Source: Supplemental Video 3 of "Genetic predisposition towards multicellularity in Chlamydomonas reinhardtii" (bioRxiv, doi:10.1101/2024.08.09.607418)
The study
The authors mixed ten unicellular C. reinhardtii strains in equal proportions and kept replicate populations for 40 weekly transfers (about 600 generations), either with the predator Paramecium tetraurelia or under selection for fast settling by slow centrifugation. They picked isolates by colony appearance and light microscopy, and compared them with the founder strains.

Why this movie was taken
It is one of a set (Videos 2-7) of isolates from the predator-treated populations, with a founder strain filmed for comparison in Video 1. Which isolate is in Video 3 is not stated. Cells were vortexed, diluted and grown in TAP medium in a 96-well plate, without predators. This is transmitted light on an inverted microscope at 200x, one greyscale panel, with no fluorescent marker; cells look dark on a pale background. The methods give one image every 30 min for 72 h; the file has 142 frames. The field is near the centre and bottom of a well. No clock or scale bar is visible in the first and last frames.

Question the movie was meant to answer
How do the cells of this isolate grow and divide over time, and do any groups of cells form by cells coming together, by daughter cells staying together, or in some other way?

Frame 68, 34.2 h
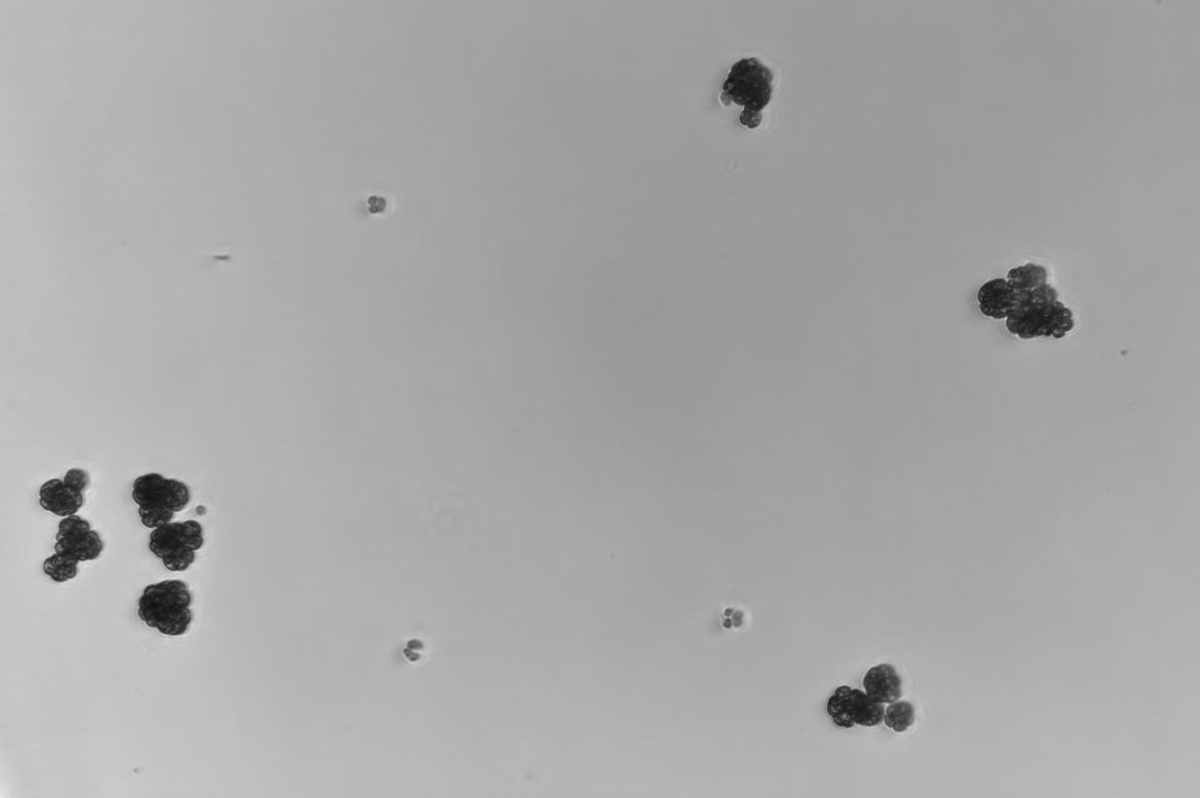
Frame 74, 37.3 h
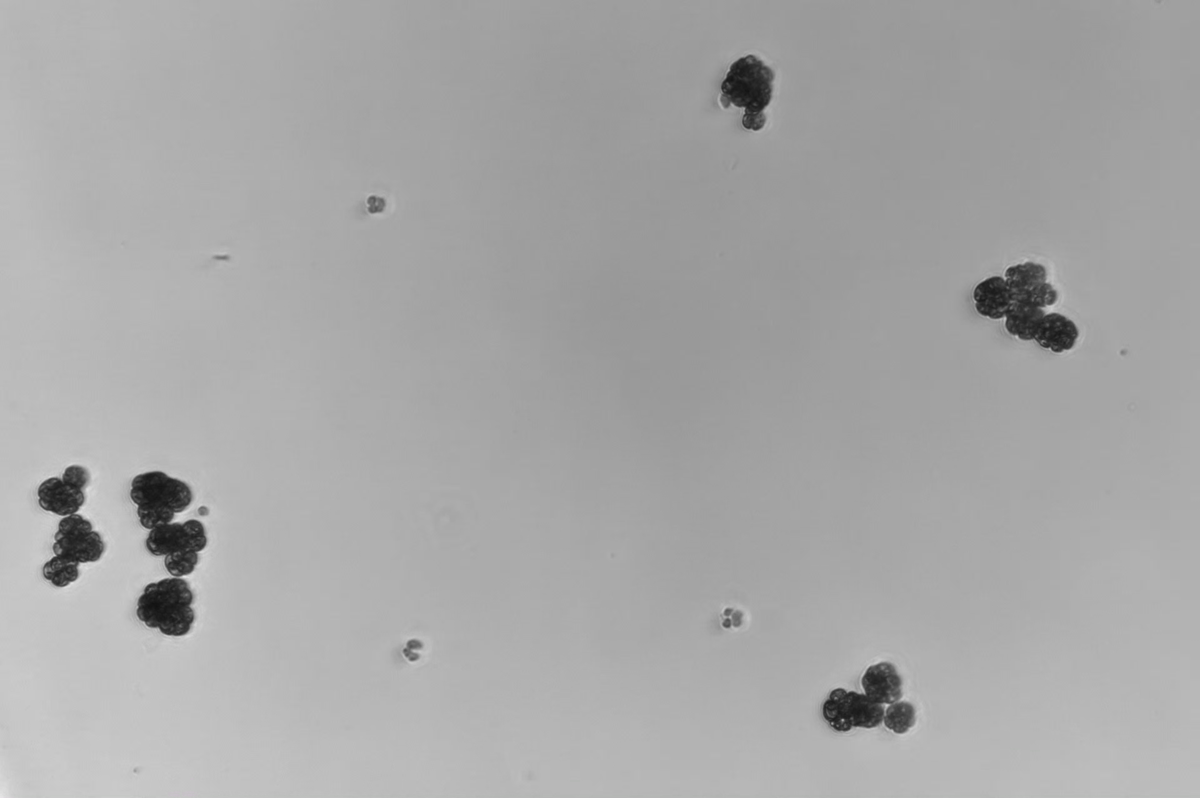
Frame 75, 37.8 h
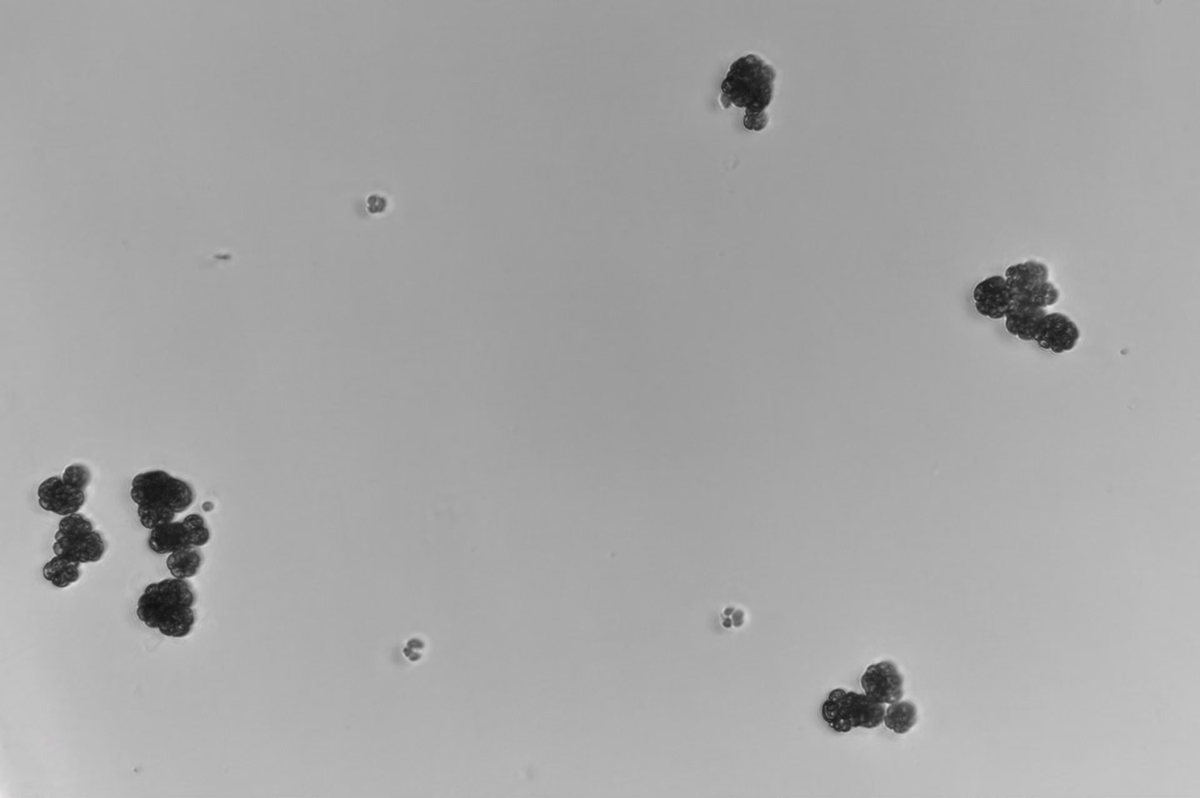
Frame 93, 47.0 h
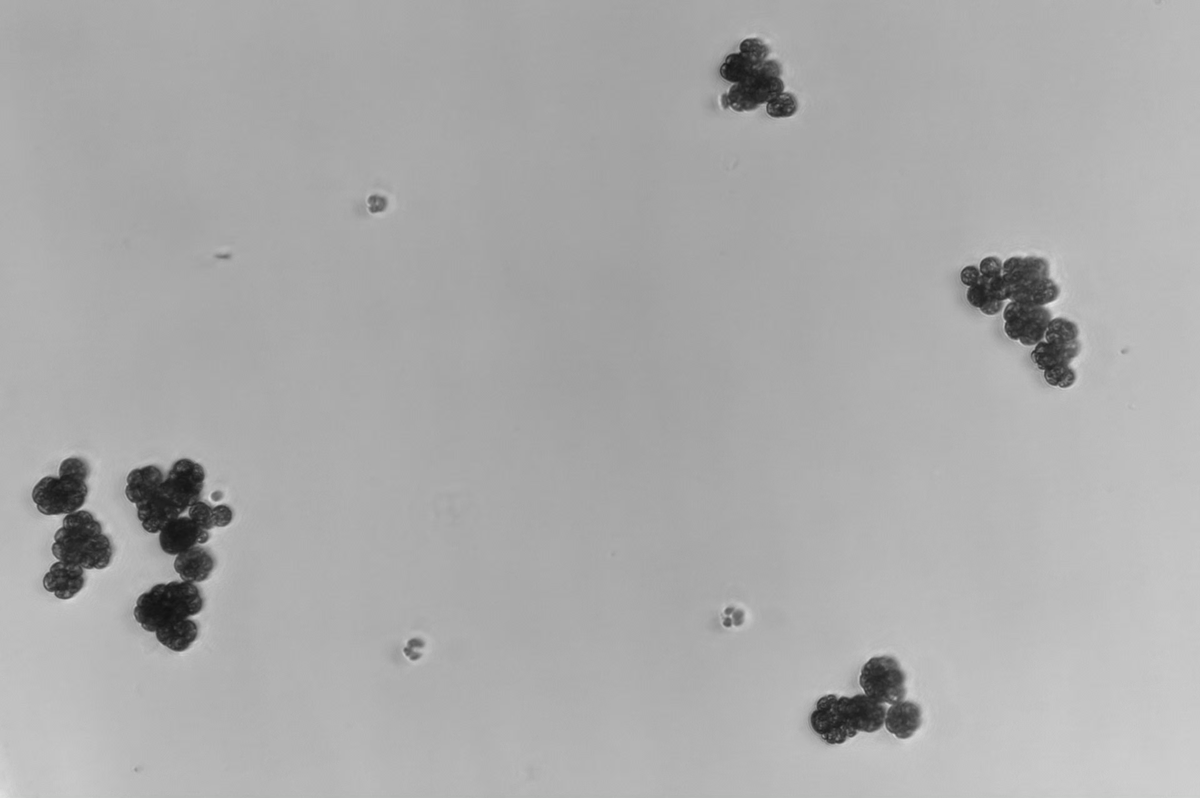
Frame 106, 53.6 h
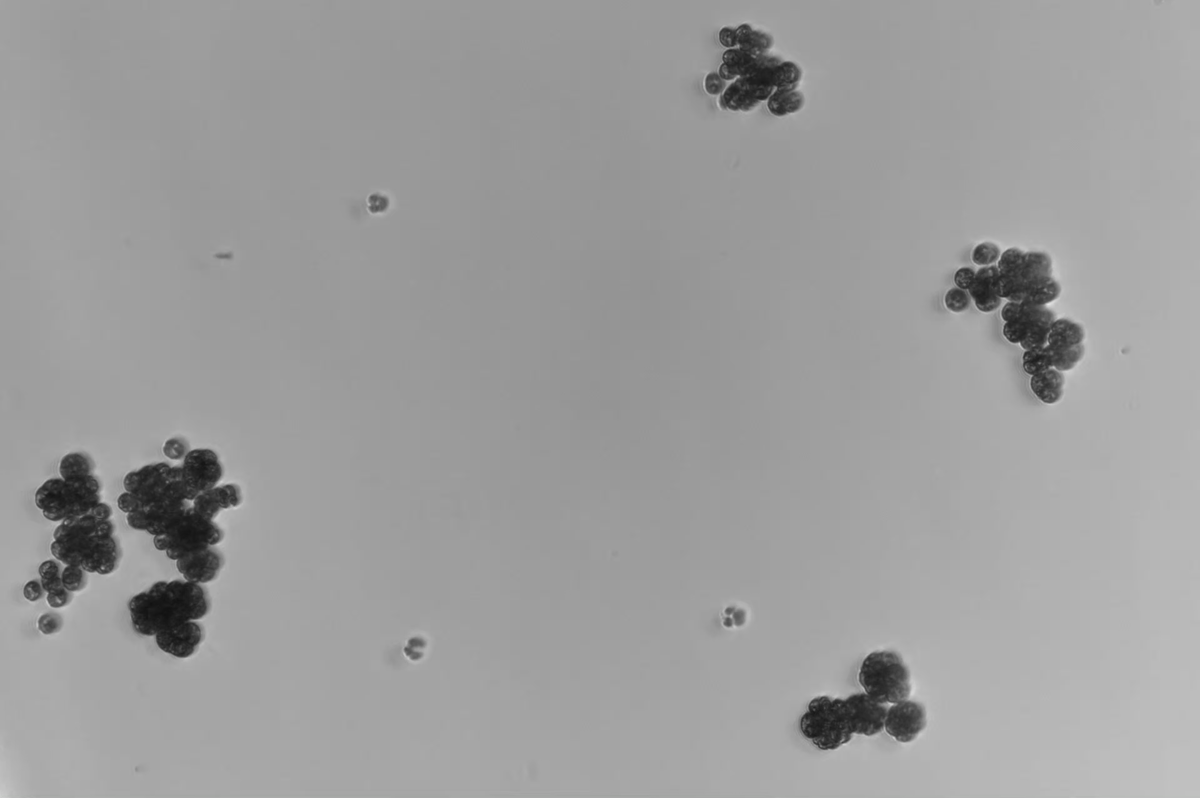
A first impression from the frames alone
A clonal packet stays closed for about 41 h, then opens within about an hour without releasing swimmers. Seen: this cell stays single for about 28 h and cleaves at 28.6-30 h. Its progeny remain one smooth, round, darkening body until 70.0 h. By 71.0 h the body is a low heap of small rounded units that stay in place. Known: ordinary Chlamydomonas daughters digest the mother wall and swim away soon after division. Inference: hatching here is greatly delayed rather than absent, and the last step is abrupt, as if a wall failed around daughters already formed. Retention lasts long enough for growth, and probably further division, inside the envelope.

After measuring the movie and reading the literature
One cell's daughters stay packed 40 hours, then spread
In an alga bred under predator attack, one cell divided at about 29 hours, its offspring stayed packed in one swelling round body for another 41 hours, and the body then came apart between two or three half-hourly pictures into a heap of large cells that had not visibly left when filming ended an hour later.

The decisive tests, a wall stain, optical sections and faster imaging, cannot be run on this file. What follows is one packet, timed, with its mechanism untested.

Chlamydomonas normally divides inside its mother wall, digests that wall and swims away. This isolate evolved under predation and its daughters stay together. The first reader singled out one cell whose progeny stayed packed for about 41 h and then came apart.

For that packet (1 of 1 followed closely) the pixels agree. A single round body grows until a bright cleft crosses it at frames 57-60, 28.6-30.1 h, with a texture spike and lasting darkening. Neighbours show the same cleft at about 9-10 h before becoming lobed, so I read it as division. The body stays round or nearly so until frame 138 (70.0 h), collapses at 139 and is a set of separate rounded cells at 140. It is already domed from about frame 128, so yielding may have begun earlier. Half-hourly images and two remaining frames cannot rule out brief swimming.

Fitted radius rose from 11.9 px after cleavage to about 18 px before opening (late frames), a 3-4-fold volume gain if spherical. The visible units are about 18 px across by eye. If there were about eight, each grew roughly 3-fold after division. Further division inside is neither needed nor resolved, and the envelope is inferred from the outline.

Other packets limit the claim. Two trio neighbours loosened about 42-47 h after dividing, but over hours, as did the one packet timed in Video 7. A lower-right cell was still largely packed after about 62 h, and the lower-left group shed a multicellular lobe at 27-33 h. So long retention is ordinary in this movie, its length varies, and a sudden last step is not general. Late loosening appears in 3 of 4 evolved-isolate movies opened, not in Video 2. In the founder, one packet left within about 3.5 h but another stayed about 20 h.

The best explanation is delayed hatching; wall rupture, enzymatic loosening and matrix adhesion remain open. The source paper reports clonal division within matrix-held clusters but, in what I read, no retention time or opening. Growth inside the maternal wall without motile propagules was described in 2019, and slow-hatching mutants are known. Only the single-packet timing and swelling are added.

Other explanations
1. One undivided giant cell until about 70 h, then rapid fission and release (about 0.1). For: cell borders are hidden and there are no sections. Against: the cleft, the same marker preceding lobes in neighbours, and lasting speckle. 2. Adhesive matrix rather than a closed wall holds the daughters, which round up and lose contact late (about 0.3 as main retention mechanism, overlapping with the best explanation). For: the paper attributes clusters to transparent matrix; many packets are lobed with no distinct wall; several loosen gradually. Against: this packet's near-spherical outline. 3. Mechanical bursting by growing daughters rather than enzymatic release (about 0.4 given a wall). For: 3-4-fold swelling and a change within 0.5-1 h. Against: gradual loosening in other packets. Not separable here. 4. Toppling or pushing by crowded neighbours triggers the change at frames 138-140 (about 0.2). For: crowding, and the body shifts and elongates from frame 128. 5. Focus or splice artefact (under 0.05): the new units persist over frames 140-142 and nearby objects show no matching jump.

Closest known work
Nearest opened: PMC6382799 (opened in part), Herron et al. 2019, same predator design. Isolates B2-11, B2-03 and B2-04 grow as direct descendants embedded in the maternal cell wall, no motile propagules observed, in 72 h time-lapse; it names failure of daughters to escape the mother wall as one kind of palmelloid. Same: clonal retention, no swimmers. Differs: no retention time or opening event in the passages read; propagules mostly multicellular. Left as new: only the timing and swelling of a single packet. PMC11638089 (opened): commentary on Kim et al. 2024; dyrkp1 mutants form palmelloids because hatching is slower, with low MMP1, MMP3, MMP13. Same: delayed, not abolished, hatching. Differs: identified mutant, no single-packet timing in the commentary. PMC11852343, the primary paper, was not available. PMC5607191 (listing only): FAP265 needed for hatching. PMC10179368 (listing only): palmelloids in a natural strain under high light.

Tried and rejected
First circle fit started from a wrong position; the redo loses the body from frame 121, so radii from both runs are combined. A small clump in Video 7 was missed by a misplaced crop and not used. A fixed-duration timer is not supported, given the lower-right cell. A clean founder control is rejected: one founder clump persisted about 20 h. A generally abrupt opening is rejected: other packets loosened over hours. Daughter number and size at opening were judged by eye. Packets in Videos 4 and 5 were viewed only at whole-field scale and not timed.

